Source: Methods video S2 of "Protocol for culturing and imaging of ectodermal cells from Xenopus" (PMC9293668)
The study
A methods paper on dissociating animal caps (ectoderm) from blastula-stage Xenopus laevis embryos, culturing the cells on fibronectin in diluted L-15 medium, and imaging their lysosomes, macropinocytosis, focal adhesions, actin and migration, including under treatments that mimic Wnt signalling.

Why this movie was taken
It illustrates the live drug-treatment assay. Embryos were injected at the 2-4 cell stage with DNA encoding LifeAct, a tracer of F-actin (red); dissociated cap cells were filmed 12-18 h after plating on glass-bottom chambers. Two panels side by side: left (A) control, right (A') LiCl, a GSK3 inhibitor used as a Wnt mimic (40 mM in the protocol). The protocol films the same cells before and after adding drug, but also lists 40 mM NaCl or DMSO as controls; which applies to the left panel is not stated. The general live-imaging protocol uses a 63x oil objective, about 20°C and one frame per 30 s for 20 min or more; the exact timing of this movie is not stated. No clock or scale bar is visible in the supplied frames.

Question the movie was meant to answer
Does LiCl treatment affect the behaviour of animal cap cells and their F-actin, compared with control, and if so how?

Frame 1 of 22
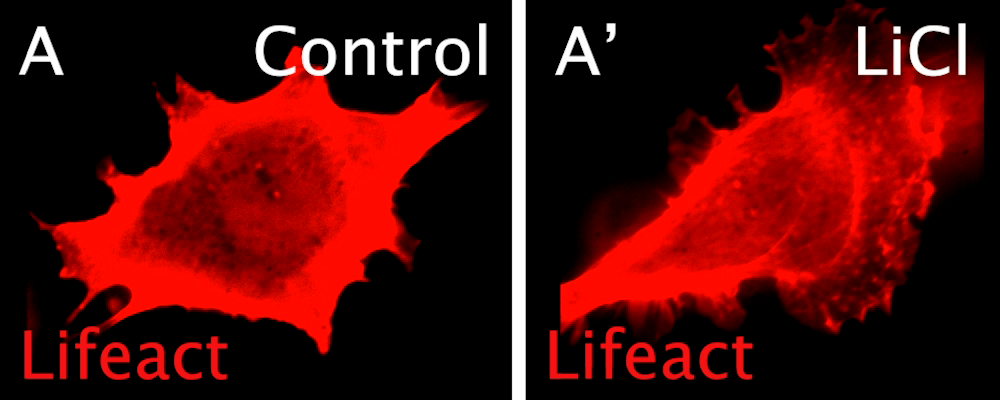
Each panel centres on an animal cap cell, embryonic ectoderm taken out of its epithelium and spread on fibronectin. Integrins grip this matrix and link it to actin. Arp2/3-branched networks typically push out thin lamellipodia, while myosin-loaded bundles pull the edge back, and the balance sets cell shape and movement. LifeAct reports F-actin, though cell thickness and unbound probe add signal. LiCl inhibits GSK3, mimicking Wnt signalling; in other work this stabilises β-catenin and raises macropinocytosis (PMC11139033), a process driven by actin ruffles. The test is whether lithium changes protrusion and F-actin dynamics.

The control cell is spread but under tension, judging by its concave margins strung between pointed, probably adherent corners, some ending in small fans. A dense actin-rich rim surrounds a dimmer centre dotted with dark inclusions, probably yolk or vesicles. The LiCl-panel cell is already polarised: it tapers to a dense tail that runs out of the imaged field, and spreads a broad, thin lamella at the other end, with F-actin puncta, a curved bundle at its base and a ragged edge. Faint veil-like protrusions fringe its flanks. A diffuse, out-of-focus body lies just beyond the lamella, perhaps a neighbouring cell, so this cell may not be alone.

One frame cannot show movement or attribute this difference to lithium: cells vary, time in drug is unknown, and mosaic expression and saturated signal prevent comparing F-actin amounts.

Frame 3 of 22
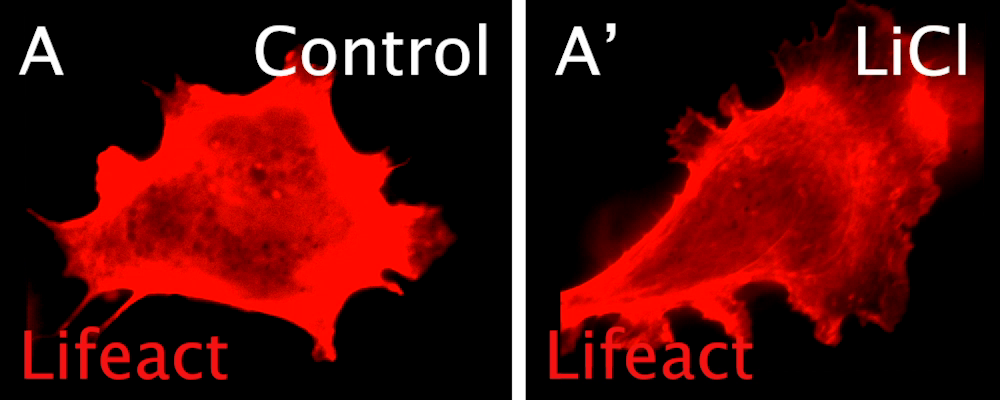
The control cell is trading one protrusion for another. Its longest arm has been pulled in, so that corner's adhesions probably released under myosin tension, while a neighbouring stretch of margin has pushed out a broad, thin fan with F-actin puncta, as expected of Arp2/3-driven growth. At the opposite end, a small looped fan has collapsed to thin strands, probably retraction fibres still stuck to fibronectin, and a smooth, blunt lobe bulges nearby, possibly a bleb. Adhesion at these corners is therefore short-lived, and untreated cells already remodel strongly.

The LiCl-panel cell keeps its tail and broad lamella but reorganises its actin. The curved bundle at the lamella's base has faded, with fine fibres now visible along the cell body, and the flank veils have become denser, scalloped lobes, suggesting ruffling or partial retraction. An intense patch has grown near the lamella's outer edge; it could be folded, thickened membrane or an overlapping neighbour. None of this yet isolates a lithium effect.

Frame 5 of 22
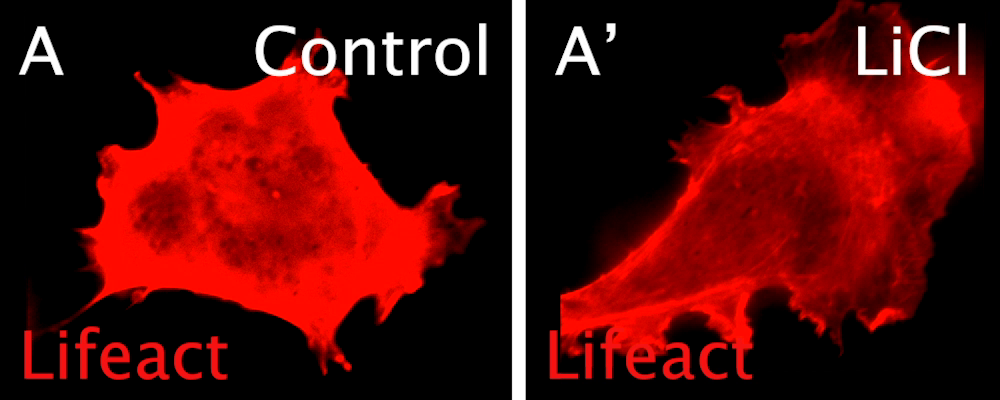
The control cell is retracting one end while extending the other, so it may be starting to shift as a whole. Its spread, pointed end has pulled in to a blunt, spiky margin, and one of its two trailing strands has shortened to a stub, probably as adhesions gave way to myosin tension. The wider saturated zone there fits cytoplasm piling up and thickening, since a thicker cell gives more signal even without new F-actin. The opposite fan has pushed further out on a narrow neck. The blunt lobe has partly flattened and now carries a thin patch, so it may be an ordinary protrusion rather than a bleb.

The LiCl-panel cell has pushed its lamella outward along most of the front, both beside the intense patch and at the far corner, where the advancing edge is thick and dense. Only a small lobe next to that corner has shrunk, to a thin spike. Its flank veils have narrowed into dense, curled folds, which favours ruffling or retraction. A strong bundle now lines one side of the tail, probably contractile. Both cells remodel, but the LiCl-panel cell keeps its polarity.

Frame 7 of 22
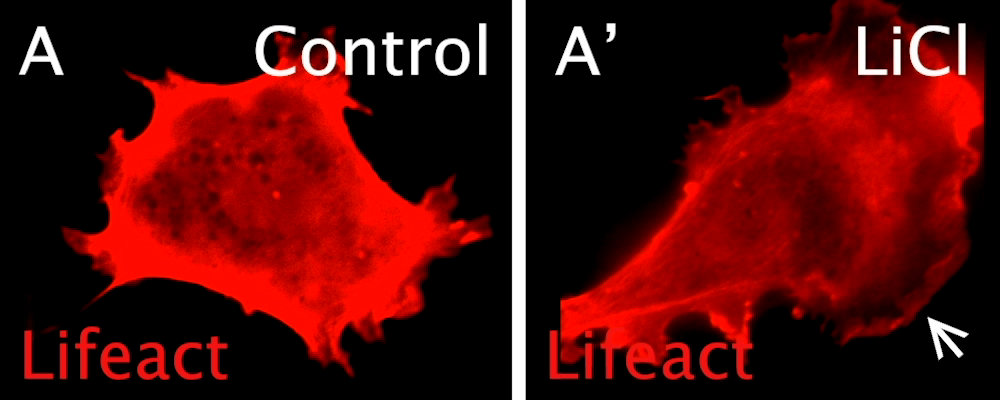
The LiCl-panel cell has extended its lamella into a broad, rounded front, absorbing the notch beside its dense corner. A thin, F-actin-rich rim now follows this margin at the authors' arrow. This fits Arp2/3-driven protrusion with the edge beginning to lift into a ruffle. Ruffles can fold back and seal into macropinosomes, but no closed cup or new vesicle is visible here. The intense patch has thinned into a band at the margin, while the lamella has spread across most of the diffuse body that lay beyond it; an overlapping neighbour is therefore at least as likely as folded membrane. The flank folds have shrunk and the tail bundle is weaker, so activity seems to concentrate at the front, although fine detail is softer here and slight defocus could hide thin fibres.

The control cell is protruding again at the end that had retracted, with small fans beside its last, fading strand, while the opposite fan splits into fingers and a third side puts out ragged thin lobes and a spike. That weakens my suggestion of whole-cell movement: its protrusions compete in several directions. Its dim centre has widened and the inclusions look sharper, probably from cytoplasmic redistribution or flattening, though a focus shift could do the same.

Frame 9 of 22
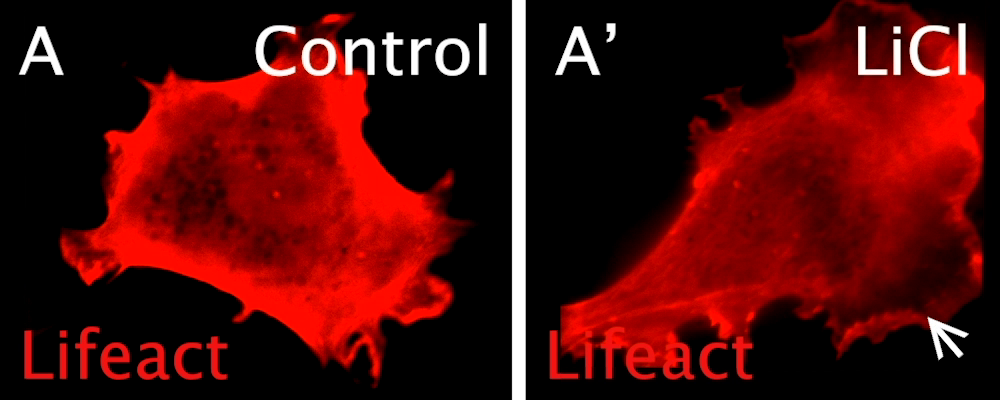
The LiCl-panel cell keeps advancing its front, which now reaches the panel's border beside the arrow. Behind the edge lies a larger, dimmer zone, as expected of a thin lamella, while the rim has become denser and serrated, fitting continued actin assembly and ruffling. No closed cup or new vesicle is visible, so uptake cannot be inferred. Its flank is smoother, and fine fibres again stand out in the tail, so the earlier weakening of that bundle did not last. The intense patch has broadened again, leaving folded membrane or a neighbour both possible.

The control cell still makes protrusions on several sides, but one is growing larger: a thin fan with a dense, F-actin-rich streak near its tip now extends from the margin partly hidden by the panel label. Elsewhere, one fan has shrunk to tapered spikes while a neighbouring lobe curls into a dense-rimmed loop, probably folding or ruffling. The cytoplasm behind them is dimmer, suggesting local thinning, and a small fan has spread where the last strand disappeared. Neither ruffle-like edges nor thin fans are therefore unique to LiCl; the contrast for now is one broad lamella versus several separate protrusions.

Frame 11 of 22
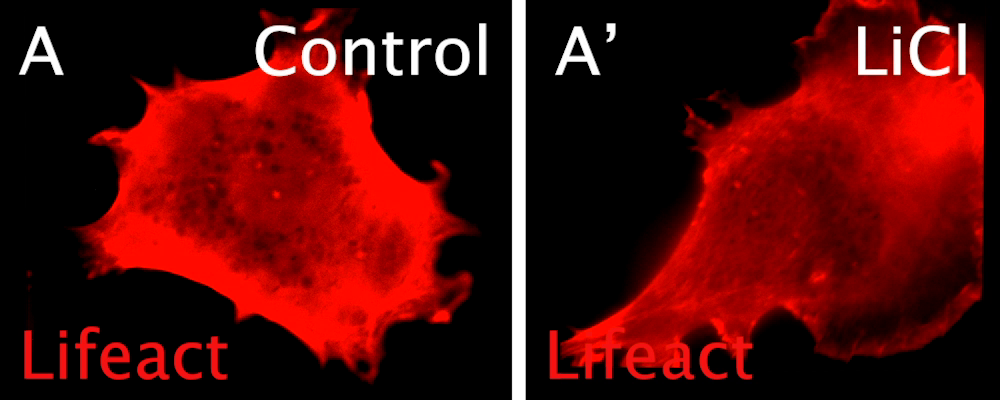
The LiCl-panel cell is pulling in its rear while its front keeps spreading. The tail's spiky end has come into the imaged field, the tail has narrowed, and its flank margin has drawn in to a deeper concave arc. The long internal bundle has faded as F-actin gathers along that margin near the tail, probably a myosin-loaded cable strung between adhesions. Fine cytoplasmic texture in the cell body has shifted slightly toward the front, much less than the margin near the tail, so the body is beginning to follow while the rear shortens faster. Several small bright spots in the body have kept exactly the same image positions since the start and are probably optical, so they cannot serve as cell landmarks.

The lamella's serrated edge has smoothed into a convex, thin-rimmed arc, so the ruffle there has probably flattened. The intense patch is broader and blurred, suggesting thick or folded material, or another cell, above the focal plane. A small bright cluster has appeared behind the lamella; an actin-coated vesicle is possible, but no uptake is visible.

The control cell has collapsed one fan into spikes and its curled loop has shrunk, but the fan beside the label has broadened and now reaches the edge of the imaged field. It remodels piecemeal elsewhere, yet this protrusion is persisting.

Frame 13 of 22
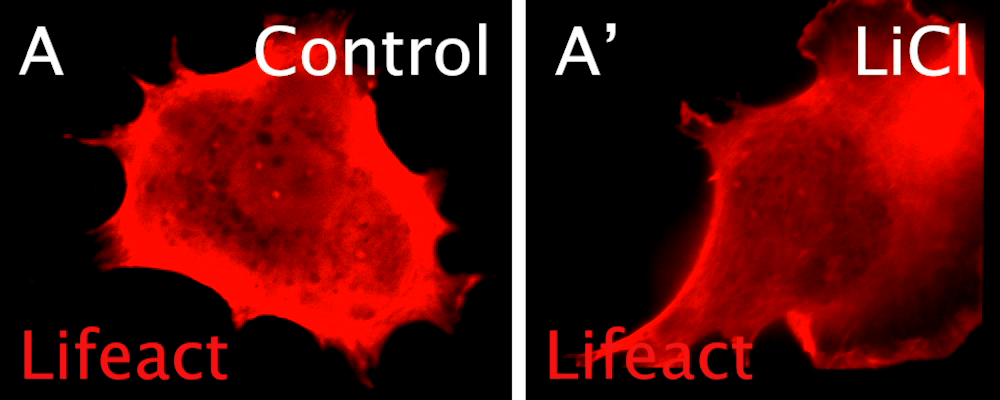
The LiCl-panel cell is contracting at its rear while its front ruffles again. The tail flank has drawn in further between its anchored ends, most strongly toward the tail, leaving a small spike, probably a retraction fibre at a residual adhesion. F-actin along this concave margin has become a continuous, thicker band, strengthening the case for a myosin-loaded cable, although piled-up cytoplasm would add signal. Texture in the cell body has moved toward the front by about half the distance covered by the mid-flank margin. The rear is therefore contracting and the body is being carried forward, which looks like translocation rather than edge retraction alone.

The lamella has crept outward, and its rim has thickened, with a dense fold at its inner corner. The flattening in my last note was therefore brief, and the edge appears to switch between spreading and ruffling. The small bright cluster has gone; without a traceable vesicle, it does not support uptake.

The control cell has withdrawn its curled loop and several fans to short spikes between smooth concave arcs, with one new thin spike and one small fan. Its spread area has hardly changed, however, because the broad fan beside the label is still extended. Contraction thus occurs in both cells, but only the LiCl-panel cell pairs it with a rapidly retracting rear.

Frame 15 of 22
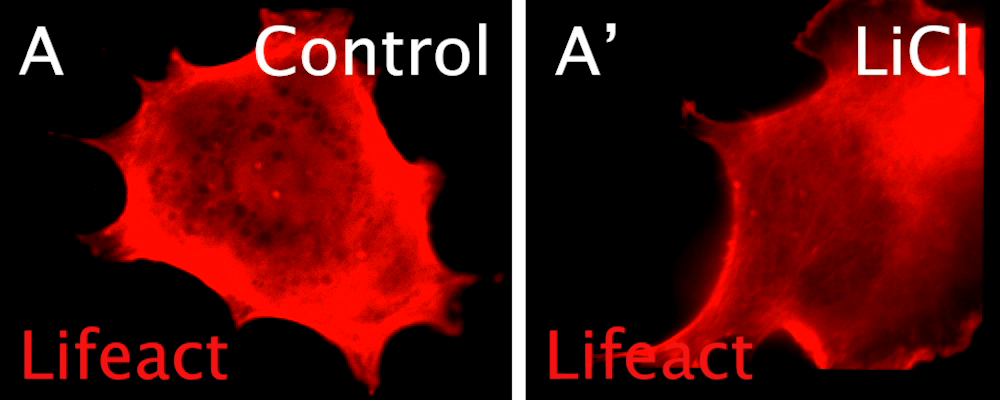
The LiCl-panel cell is still pulling in its rear flank, now along its whole length, and the cell body's texture has again moved toward the front, on average about half as far as the margin. This fits a contracting rear pushing or pulling cytoplasm forward. The residual spike has gone, and the upper corner's veil has thinned to a knobbed tether, as expected when adhesions yield one by one. The marginal band is thinner along its upper part, so some of its earlier brightness may have been piled-up cytoplasm rather than cable. A diffuse glow stays just outside this margin and travels with it, probably out-of-focus cytoplasm of a thick rear that overhangs the attached edge. Fine fibres now fan from the tail into the body, perhaps carrying tension forward. Much of the front has extended out of the imaged field, and its inner fold is broader; no vesicle is visible.

The control cell has smoothed some spikes into arcs, while a corner with spikes has refilled into a fan and a lobe bulges from the adjoining flank. The fan beside the label stays broad at the edge of the field, and the cell body has crept slightly toward that side. Its protrusion is multidirectional, with one direction now more persistent than the others.

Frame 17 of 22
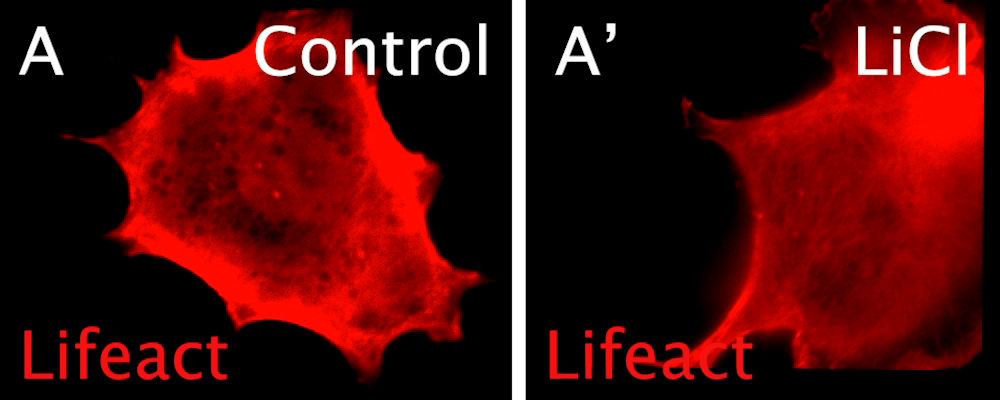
The LiCl-panel cell keeps drawing in its rear flank, faster than before, and its body texture is again displaced toward the front by less than the margin. The cell is therefore shortening from behind while it advances. The marginal band is dimmer and narrower except near the tail, so F-actin is not simply accumulating as the edge contracts. A faint spot just outside the margin is one of the image-fixed spots showing through the glow that fringes the rear; it is not evidence that the cell has left material on the fibronectin.

On the tail's other side, the dense fold has opened into a thin, ragged lamellar edge, suggesting that piled-up membrane and actin respread. The lower front now fills the field's corner, while the upper lobe has drawn in along its side and its rim is again serrated, probably ruffling; no closed cup is visible.

The control cell has shortened several spikes and flattened a side lobe, while one new spike has grown, and its dense rim has narrowed as the dim centre widened. Its broad fan persists at the edge of the field. It has a lasting protrusion, but still lacks the LiCl-panel cell's large rear retraction.

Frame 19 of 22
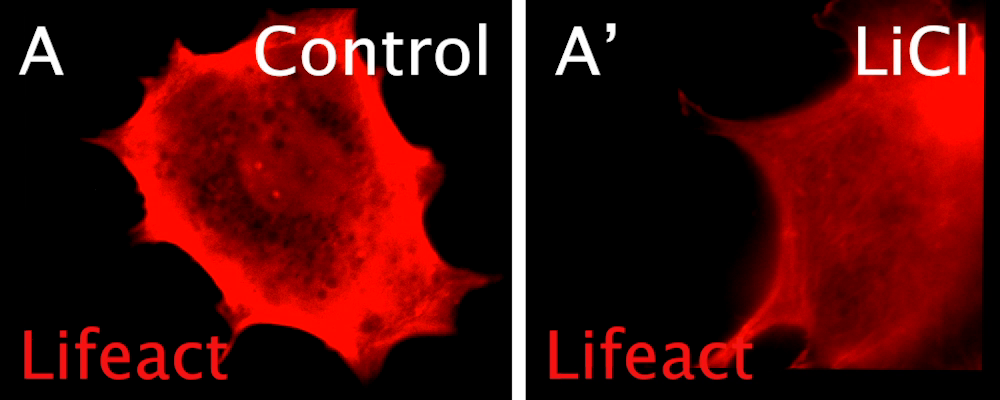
The LiCl-panel cell is still retracting its rear, and its body texture now moves toward the front by more than half as much as the margin, so the whole visible cell is advancing. The marginal band has dimmed and separated into parallel strands converging on the tail. The rear therefore looks less like one cable and more like several bundles sharing load, although this panel has lost fine detail and slight defocus could contribute. The upper tether has lengthened as the corner withdrew, showing that its far end still holds while the cell pulls away. The ragged edge beside the tail has narrowed, so its respreading was brief. The front fills more of the lower border, but most of its edge is out of view.

The control cell's saturated rim has widened inward around a smaller dim centre. Its visible spread area has stayed the same even though some margins drew in, so contraction of the whole cell is not shown; cytoplasm shifting toward the rim, or a change of focal level, would explain it. Two spikes have lengthened and the fan beside the label remains broad, so the cell still protrudes in several directions.

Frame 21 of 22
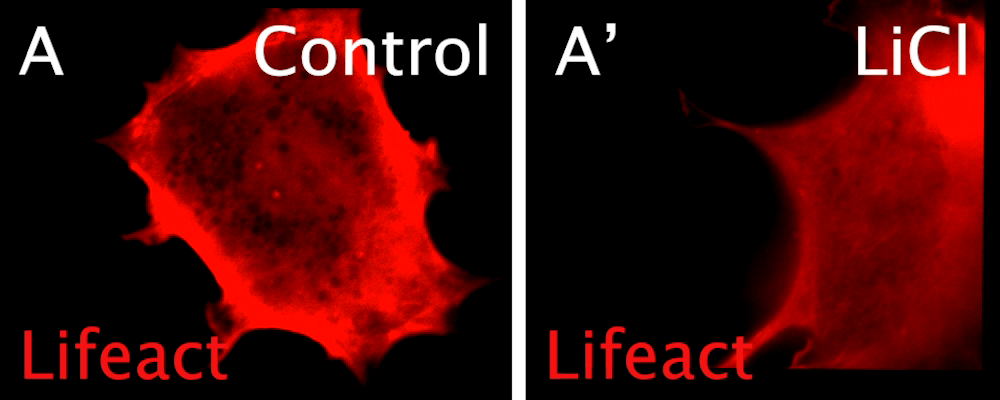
The control cell is thinning back out at its periphery. The dense rim has narrowed along one end and the dim centre has widened again while the spread area stays the same, so the thickening in my last note was brief, probably cytoplasm shifting in and out of the margin or a change of focal level. With less signal there, a fine F-actin arc shows parallel to that edge, and a small dense patch sits at the pointed corner, perhaps a bundle and its anchorage. That corner has drawn in slightly, while the next has grown a longer, lobed spike. The broad fan beside the label still reaches the edge of the field. The smooth area that is probably the nucleus now lies off the position it held earlier, so the body has crept a little as the edge remodelled; the two bright spots seen within it are image-fixed and say nothing about its movement.

The LiCl-panel cell has pulled its rear flank further in, and its body texture again shows net movement toward the front. The parallel strands have merged into a smooth, dim margin, the tether has thinned to fine threads still anchored at the far end, and the edge beside the tail has curled into a small loop. The upper lobe has withdrawn, so its protrusion is not uniformly sustained.

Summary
On fibronectin, ectodermal cells typically balance actin-driven protrusion against myosin contraction, with adhesions deciding which margins hold. No timing is given, so I use frame numbers; each image is held for two frames, giving eleven time points.

The control cell remodelled its margins piecemeal. Fans collapsed into spikes (1-13), and new fans and spikes grew at several corners. It was not static: one thin fan, partly behind the label, grew (5-11), reached the edge of the field and stayed broad (11-21), the visible spread area rose by about a fifth, and the body crept slightly. Its dense rim also widened then narrowed (19-21) without a change in area.

The LiCl-panel cell was already polarised at frame 1. Its lamella spread outward (3-11), with a rim that ruffled, smoothed and ruffled again (7-13), then largely left the imaged field (15 onward). Its rear flank drew in throughout and fastest late (11-21). From 11 to 21 its body texture moved toward the front about half as far as the rear margin, so the cell shortened from behind and translocated, over the movie roughly twice as far as the control's body.

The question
This movie answers the question partly. The LiCl-panel cell built a broad, ruffling lamella (7-13) and paired it with sustained rear retraction and body movement (11-21). The control cell made competing protrusions and one lasting fan, but no comparable rear retraction. This fits lithium favouring lamellar protrusion and directional movement. It does not prove it: there is one cell per panel, polarity was present at frame 1, no before-drug period is identified, and the control may be a different cell. Ruffle-like folds (9) and a broad fan (11-21) also appeared in the control. F-actin amounts cannot be compared because signal is saturated and expression mosaic. No macropinocytic cup or uptake was resolved.

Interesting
1. The LiCl-panel cell's rear margin advanced about twice as far as its body texture (11-21), while its upper corner stretched into a tether whose far end held. Contraction may release rear adhesions one by one and carry the body forward. Fairly sure of the movement, unsure of the mechanism. The stationary bright spots are not adhesions: they stay image-fixed from the first frame, and four of them match spots in the control panel turned by 180°, as expected of the optics. Test: image LifeAct with tagged paxillin and myosin, with and without a myosin inhibitor.

2. The LiCl-panel front alternated between ruffled and smooth (7-13), suggesting cycles of actin assembly, lifting and re-adhesion. Fairly sure it changed; few cycles were seen, so periodicity is a guess. Test: edge kymographs at faster frame rates, with Arp2/3 inhibition and fluorescent dextran to ask whether ruffles seal into macropinosomes.

3. An intense patch near the LiCl-panel front persisted and became broad and blurred (3-21), where a diffuse body already lay beyond the lamella (1-5). An overlapping neighbour, whose contact might itself bias polarity, is somewhat more likely than folded cortex. Unsure. Test: z-stacks of isolated cells carrying a membrane marker, or mixed cells labelled differently, over a wider field.

